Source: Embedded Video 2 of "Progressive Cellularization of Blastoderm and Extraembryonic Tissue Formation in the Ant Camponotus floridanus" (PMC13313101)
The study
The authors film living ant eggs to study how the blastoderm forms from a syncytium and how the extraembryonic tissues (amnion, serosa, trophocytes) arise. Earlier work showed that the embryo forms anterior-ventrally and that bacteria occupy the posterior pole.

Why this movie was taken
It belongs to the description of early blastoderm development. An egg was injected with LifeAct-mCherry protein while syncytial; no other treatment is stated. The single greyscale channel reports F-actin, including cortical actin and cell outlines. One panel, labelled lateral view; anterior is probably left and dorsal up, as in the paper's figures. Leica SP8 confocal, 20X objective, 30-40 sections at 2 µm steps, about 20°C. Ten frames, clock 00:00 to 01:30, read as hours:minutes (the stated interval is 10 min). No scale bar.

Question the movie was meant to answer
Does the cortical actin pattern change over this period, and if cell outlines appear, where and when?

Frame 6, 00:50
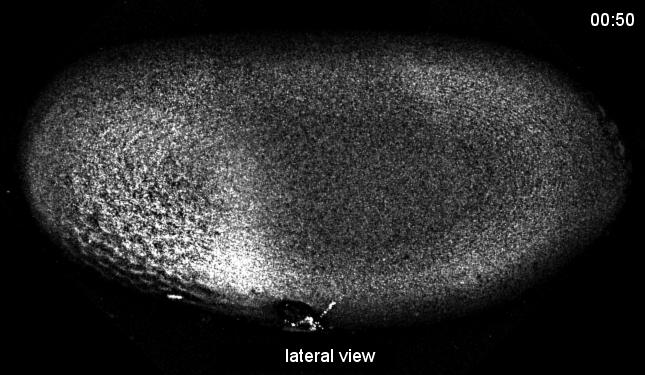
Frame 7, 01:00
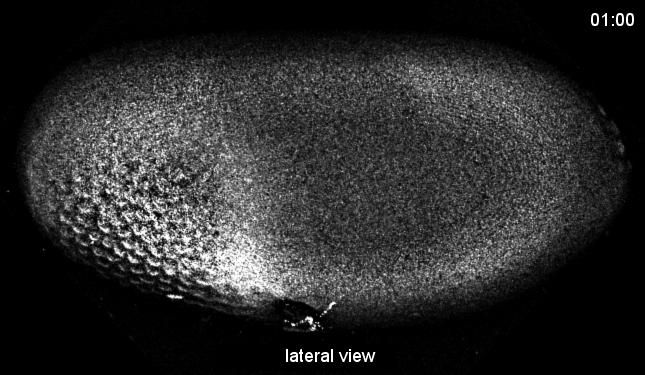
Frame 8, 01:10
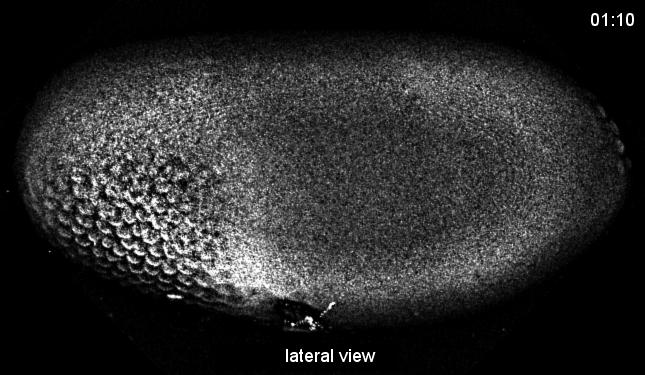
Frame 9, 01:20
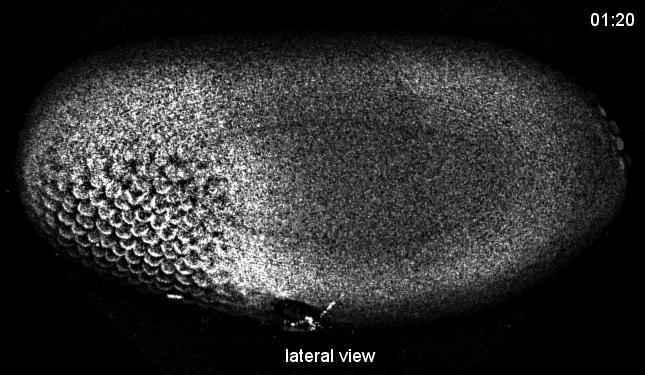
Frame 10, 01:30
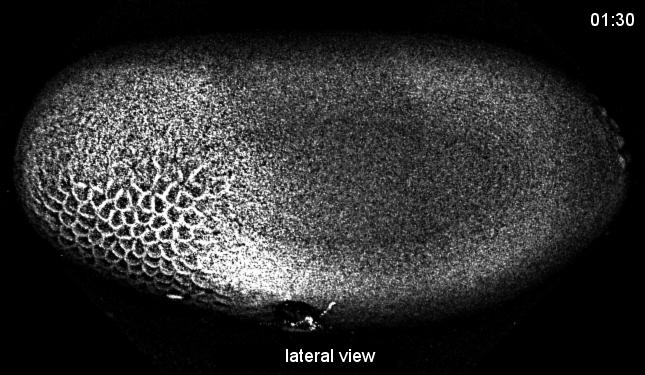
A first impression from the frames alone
Separate actin domes become a continuous polygonal network within about 20 min at unchanged unit number. Seen: rounded units with granular faces and dark clefts (01:10) become thin-rimmed units with darker interiors (01:20), then polygons sharing one strong border with no clefts (01:30). Spacing stays near 2% of egg length. Established: in Drosophila syncytial embryos actin caps expand, meet and give way to transient furrows. Inference: a comparable cap-to-furrow switch in an ant. Whether it is a mitotic furrow stage or early cellularisation cannot be told without nuclei or depth.

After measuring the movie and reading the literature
Ant egg's first cell outlines are temporary
In two carpenter ant eggs, separate actin-rich bumps join into a honeycomb within 20-30 minutes; the paper calls this the start of cell formation, but in both eggs the pattern is lost within about an hour and a finer honeycomb with roughly 1.4 to 2 times as many units takes its place.

No nuclei or depth can be seen in these movies, so whether the units divide, and whether they are open to the yolk, is untested; and the one test of division unit by unit did not show doubling (at best 11 of 28 mother units held two).

Before insect eggs become cellular, many nuclei share one cytoplasm. In Drosophila, an actin cap sits over each cortical nucleus; before each division the caps give way to a honeycomb of furrows that then regresses. Is the ant honeycomb that temporary kind or the start of real cells?

The observation is confirmed. Anterior-ventral domes separated by clefts (01:10) become thin-rimmed units (01:20) and then polygons sharing borders (01:30). The largest connected bright piece jumps from 0.54 to 0.98 of the bright area, unit number stays within about 10%, and 26 of 27 units match from 01:30 to 01:40. Drift and saturation do not account for it. A second egg, filmed ventrally, does the same (0.18 to 1.00).

The continuation goes further than the first reader could. In 2 of 2 eggs the first honeycomb loses its pattern: the match to it falls to the pre-network level in 30 min ventrally and 60 min laterally, while the later honeycomb keeps roughly two-thirds of its match for 40-60 min. By 03:10 the count has risen 1.4-2.1x, depending on egg, start frame and method. The ventral egg shows a clear second set of separate domes, often in pairs, before a finer honeycomb.

Some results pull the other way. In the lateral egg some heavy borders seem to linger to 02:10 and the network stays mostly connected (minimum 0.77). Lateral counts at 02:20-02:30 are hardly up, and ventral counts keep climbing after 03:10, so this is not one clean doubling. The second honeycomb also drifts away from its own pattern over two hours.

So, seen: the first honeycomb is replaced by a finer one. Inferred: a division round, with retracting syncytial furrows; closed cells dividing together remain a real rival.

The paper shows the honeycomb in Fig 2a and calls it the first phase of cellularization, without describing its replacement; Supporting Figure S1 could not be displayed. Drosophila is the nearest known case; searches found no hymenopteran report, but the cited ant staging paper was not retrieved. Decisive test: nuclei plus membrane with cross-sections from 01:20 to 03:00.

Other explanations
1. Permanent cellularisation at 01:30-01:40, the paper's label. For: strong shared borders in Fig 2a; some lateral borders linger. Against: pattern loss and higher count in 2 of 2 eggs. As final borders, about 0.12.
2. Closed cells form at 01:30, then divide together and bulge. For: lingering lateral borders, lateral network staying mostly connected. Against: ventral match gone in 30 min with clefts reopening. No test available without depth; about 0.3.
3. Focus, projection, contrast or saturation. Against: stable egg, low saturation, second egg, no steady period in posterior control. About 0.03.
4. Compression or flow raising density. For: ventral anterior tip visibly shifts around 01:50-02:10, and movement lowers pattern match. Against: the stationary lateral egg rises 1.7x by watershed, 1.5-1.6x by points. About 0.07.
5. Nuclei arriving from inside rather than dividing. Not testable here; the failed per-mother test leaves it open. About 0.08.

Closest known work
PMC4359736 (passages opened) is the nearest: Drosophila syncytial eggs, actin caps in interphase (about 2 um furrows), rings in metaphase (6-9 um), regressing to caps each cycle. Same: caps > network > loss > caps. Differs: fly, nuclei and depth seen. Left as new: the sequence in 2 ant eggs, confined to the anterior region, in a network a paper labels cellularization.
PMC12839969, PMC10153138 (abstract openings only): Drosophila cap and pseudo-cleavage furrow cycles.
PMC9259616 (abstract opening only): cricket nuclear cycles vary with density; no such actin result seen.
PMC12505272 (passages opened): honeybee live imaging; only cleavage and cellularization times found.
PMC6047830 (passages opened): Tribolium; no temporary furrow network in those passages.
PMC13313101: source, main text read. Chen et al. 2025 and Nakao 2021, cited there, were not retrieved.

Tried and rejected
Fourier peak spacing jumped between harmonics (ventral 12.8 to 7.8 px), so it was kept only as a posterior control. Mother-to-daughter overlay came out against a simple doubling (0.93-1.25 per mother, with zeros); unit movement and merged dome-stage segments probably spoil it, but it is reported as a failed test, not explained away. Ventral watershed at 02:10-02:40 is unreliable for the same reason. Whole-box correlation: 10 min values flat (0.79-0.88 from 01:30 on); 30 min values 0.56-0.70 before 03:20, 0.69-0.79 after, a weak separation only. Tile matching was made after that, so it is a second choice of measure.

